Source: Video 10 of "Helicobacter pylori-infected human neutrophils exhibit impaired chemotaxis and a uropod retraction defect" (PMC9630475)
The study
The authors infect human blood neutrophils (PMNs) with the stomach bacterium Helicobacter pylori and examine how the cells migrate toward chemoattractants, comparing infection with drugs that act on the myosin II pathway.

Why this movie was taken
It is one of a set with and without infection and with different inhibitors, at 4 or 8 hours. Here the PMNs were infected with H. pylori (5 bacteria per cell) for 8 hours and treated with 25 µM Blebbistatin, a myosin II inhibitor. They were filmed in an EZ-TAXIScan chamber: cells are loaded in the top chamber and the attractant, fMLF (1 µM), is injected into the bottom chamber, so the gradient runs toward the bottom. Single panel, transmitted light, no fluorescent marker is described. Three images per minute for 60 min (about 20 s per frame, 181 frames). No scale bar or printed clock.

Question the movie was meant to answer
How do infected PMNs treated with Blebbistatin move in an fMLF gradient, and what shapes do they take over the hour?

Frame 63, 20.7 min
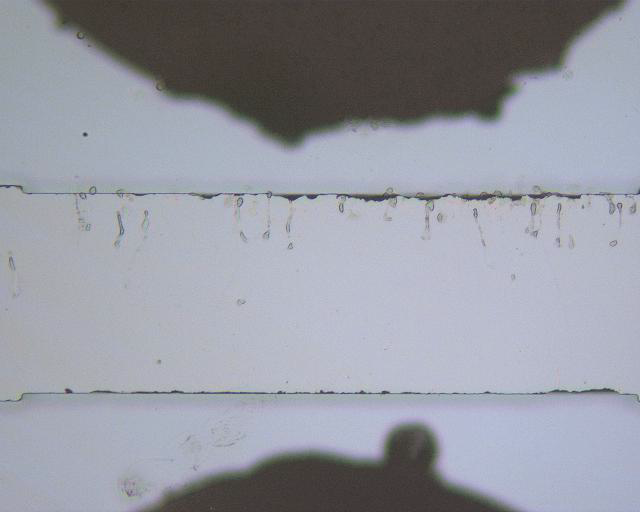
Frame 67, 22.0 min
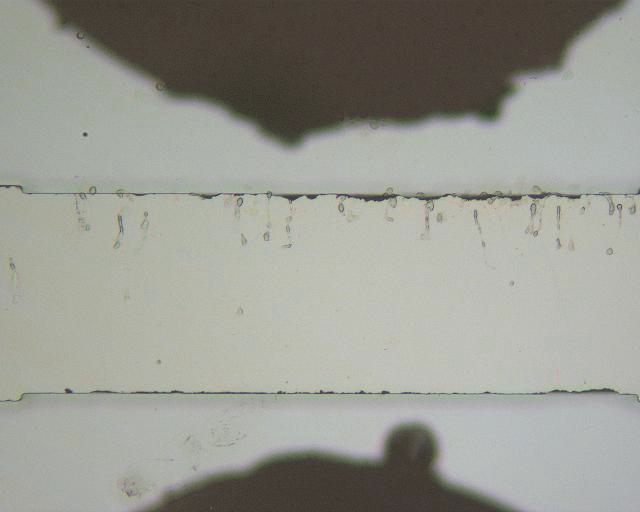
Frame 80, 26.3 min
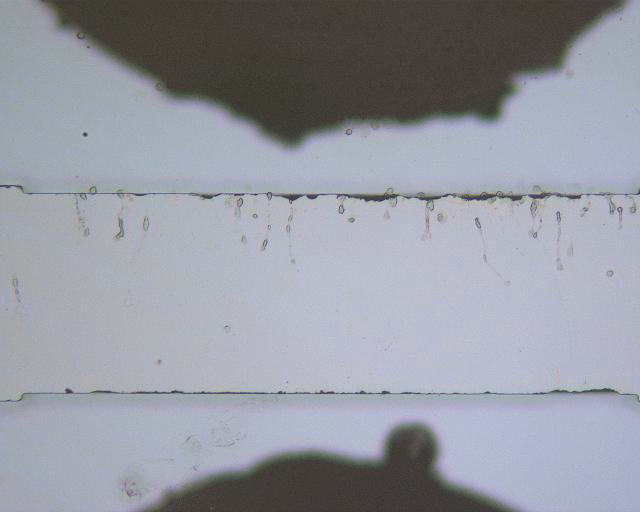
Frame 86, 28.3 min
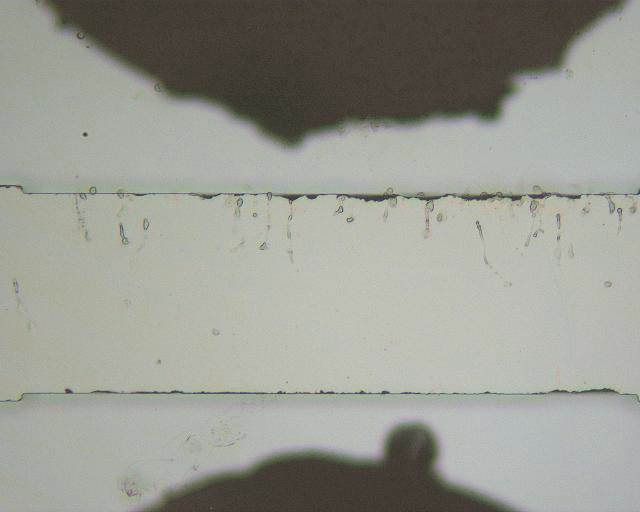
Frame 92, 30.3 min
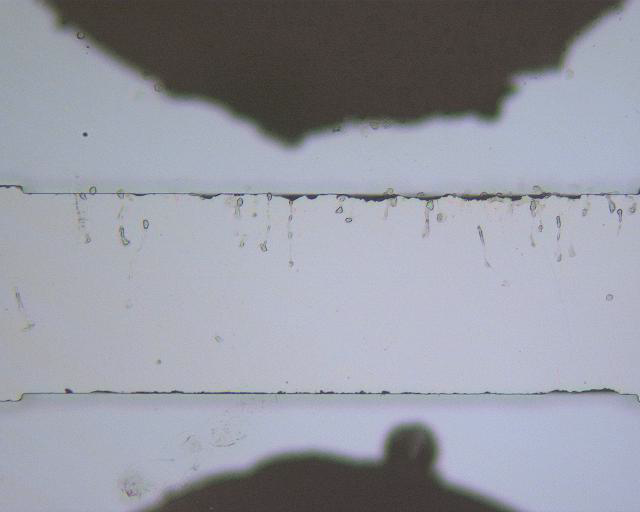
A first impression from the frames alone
A bulb torn from its stalk climbs steadily to the attractant while its parent body stays behind. Seen: the stalk is thin but whole at 20.3 min and parted by 20.7 min, leaving a pale remnant on the body. The bulb then advances steadily, about one diameter per minute, and merges with the lower lip by about 44 min. The body stays near the upper lip. Known: neutrophil pieces without a nucleus can stay motile. Inference: under Blebbistatin, protrusion against a stuck rear makes a self-contained chemotactic fragment that outperforms its parent. Sensing and motility would then be intact in the front, with the parent limited by its rear. If common, such fragments would also inflate automated counts of migrating cells.

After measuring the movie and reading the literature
Neutrophil fronts snap off and migrate on alone
In a film of infected white blood cells given a myosin II blocker, the front of one stretched cell breaks off and travels alone to the attractant while the rest rounds up near its start, and seven similar breaks were traced in three of the four other films examined.

Three tests are missing: a nuclear dye, a tether-resolving membrane image, and a drug-free uninfected film.

A neutrophil near the right end of the terrace sends a finger toward the attractant in the first minutes. It swells into a bulb on a thin stalk. For about twelve minutes the tip barely advances, 0.5 px/min. Beads then appear along the stalk, it fades over frames 58 to 62, and from frame 63 the space behind the bulb is at or near control background. Freed, the bulb moves at 5.9 px/min with no backward step in 63, at constant area, until it crosses the lower lip near frame 133. The parent draws in its stalk, creeps about 8 px and stops as a round dark body. The first reader's observation holds, with a slower speed and a parent that is not wholly still.

Of 12 strips cut from small movers, 7 showed a clean joined-then-parted sequence: 4 of 5 in Video 5, 2 of 3 in Video 9, 1 of 1 in Video 12, 0 of 2 in Video 6, and 0 of 1 for a second mover in Video 10. Six of the seven are in uninfected Blebbistatin-treated cells, so infection is not required. In drug-free Video 4 none was seen and 0 of 4 moving compact tracks were small, against 30 of 32 in Video 5 but only 2 of 5 in Video 6. With one control film and few tracks, the drug as cause is likely, not shown.

The simplest mechanism is that a rear that cannot retract holds the front back until the link parts. Against a pure brake, the joined front moved at 5.7 px/min at first and had recovered to 4.2 px/min before parting. The speed record is one event, and two other small movers in the film were slow. Whether the bulb lacks a nucleus is untested: Fig. 7A image d leans toward it, Fig. 5A and other panels against. Bulb and parent differ little in area.

The source paper reports elongation, failed uropod retraction and reduced speed and directionality. I found no mention of breakage. Tracking was manual, so any effect on Fig. 5 is unknown. The nearest opened paper shows dendritic cells rupturing into motile pieces when microtubule, Rho and myosin control fails; motile neutrophil cytoplasts are also known. What remains new is the cell type, the simple gradient and the drug: a new case of a known kind.

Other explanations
1. Two cells in line, the small one joined by chance: about 8%. For: faint stalk in frames 8-13, bulb nearly the parent's size. Against: grows as a finger, beads along the stalk, stall and release, stalk withdrawn; similar sequences in 3 other movies.
2. The bulb carries the nucleus, or some lobes, and the left-behind piece is a shed uropod (compatible with a true break): about 40%. For: Fig. 5A, Fig. 7A panels with lobes forward; bulb is the motile part. Against: left-behind body slightly larger and darker, and creeps before stopping.
3. Tether below resolution after frame 63: about 10%. For: coarse pixels, compression blocks, frame 63 only at the edge of control. Against: control level later, parent's stalk withdrawn.
4. Passive drift: under 3%. Against: static neighbours and debris; bulb weaves and changes shape.
5. H. pylori as sole cause: about 5%. Against: 6 of 7 clean breaks elsewhere are in uninfected cells. A contribution from infection is not excluded: the one drug-free film opened cannot measure a low rate.
6. Blebbistatin phototoxicity: about 10% contribution. Against: a similar break with Y-27632, but that is one event.

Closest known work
Nearest: PMC7265309 (opened, passages read). Dendritic cells with microtubule loss, nocodazole plus Y-27632, or Lfc loss lose coherence and rupture into motile pieces; Lfc-/- cells auto-fragment into migratory cytoplasts in over 25%. Same: leukocytes with disturbed Rho/myosin control pull apart and pieces move up a gradient. Differs: cell type, branched or 3D spaces with competing protrusions. Left as new: human neutrophils, a simple one-direction gradient, myosin II or ROCK inhibitor without nocodazole, and a stall-and-release speed record for one event.
PMC3808352 (opened, passages): filamin-A-null neutrophils fail to retract the uropod; it mentions MLCK-inhibited neutrophils with anchored, elongating tails. No break of a motile front in the passages read.
PMC13419584 (preprint, opened, passages): neutrophil cytoplasts without detectable nuclear signal in lung vessels, 1.2-fold faster and more persistent than nucleated cells. Differs: in vivo, linked to nuclear remodelling.
PMC7806483 (not opened, abstract start): trails generated by migrating neutrophils.
PMC4552846 (not opened, abstract): needle-cut anucleate Dictyostelium and leukocyte fragments bleb.
Classical cytokineplasts and keratocyte fragments are recalled only; searches did not return them, and older papers may already show this.

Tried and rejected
Passive drift and repeated frames: rejected. Infection as sole cause: rejected, since breaks occur in uninfected Blebbistatin movies. Darkness as a nucleus test: not accepted as proof. Two comparison objects in a check missed the target or merged with the lip (171, 190 px) and were discarded. Five strips in a check were not counted as clean: one of five in Video 5 and one of three in Video 9 (crowded), both in Video 6, and the second mover in Video 10. Breaks per cell: not measured; the compact-shape filter undercounts elongated cells and broken tracks double count. Speed before and after the break was not measured for the other seven events. Videos 1, 2, 3, 7, 8 and 11 were not opened (limit of five).

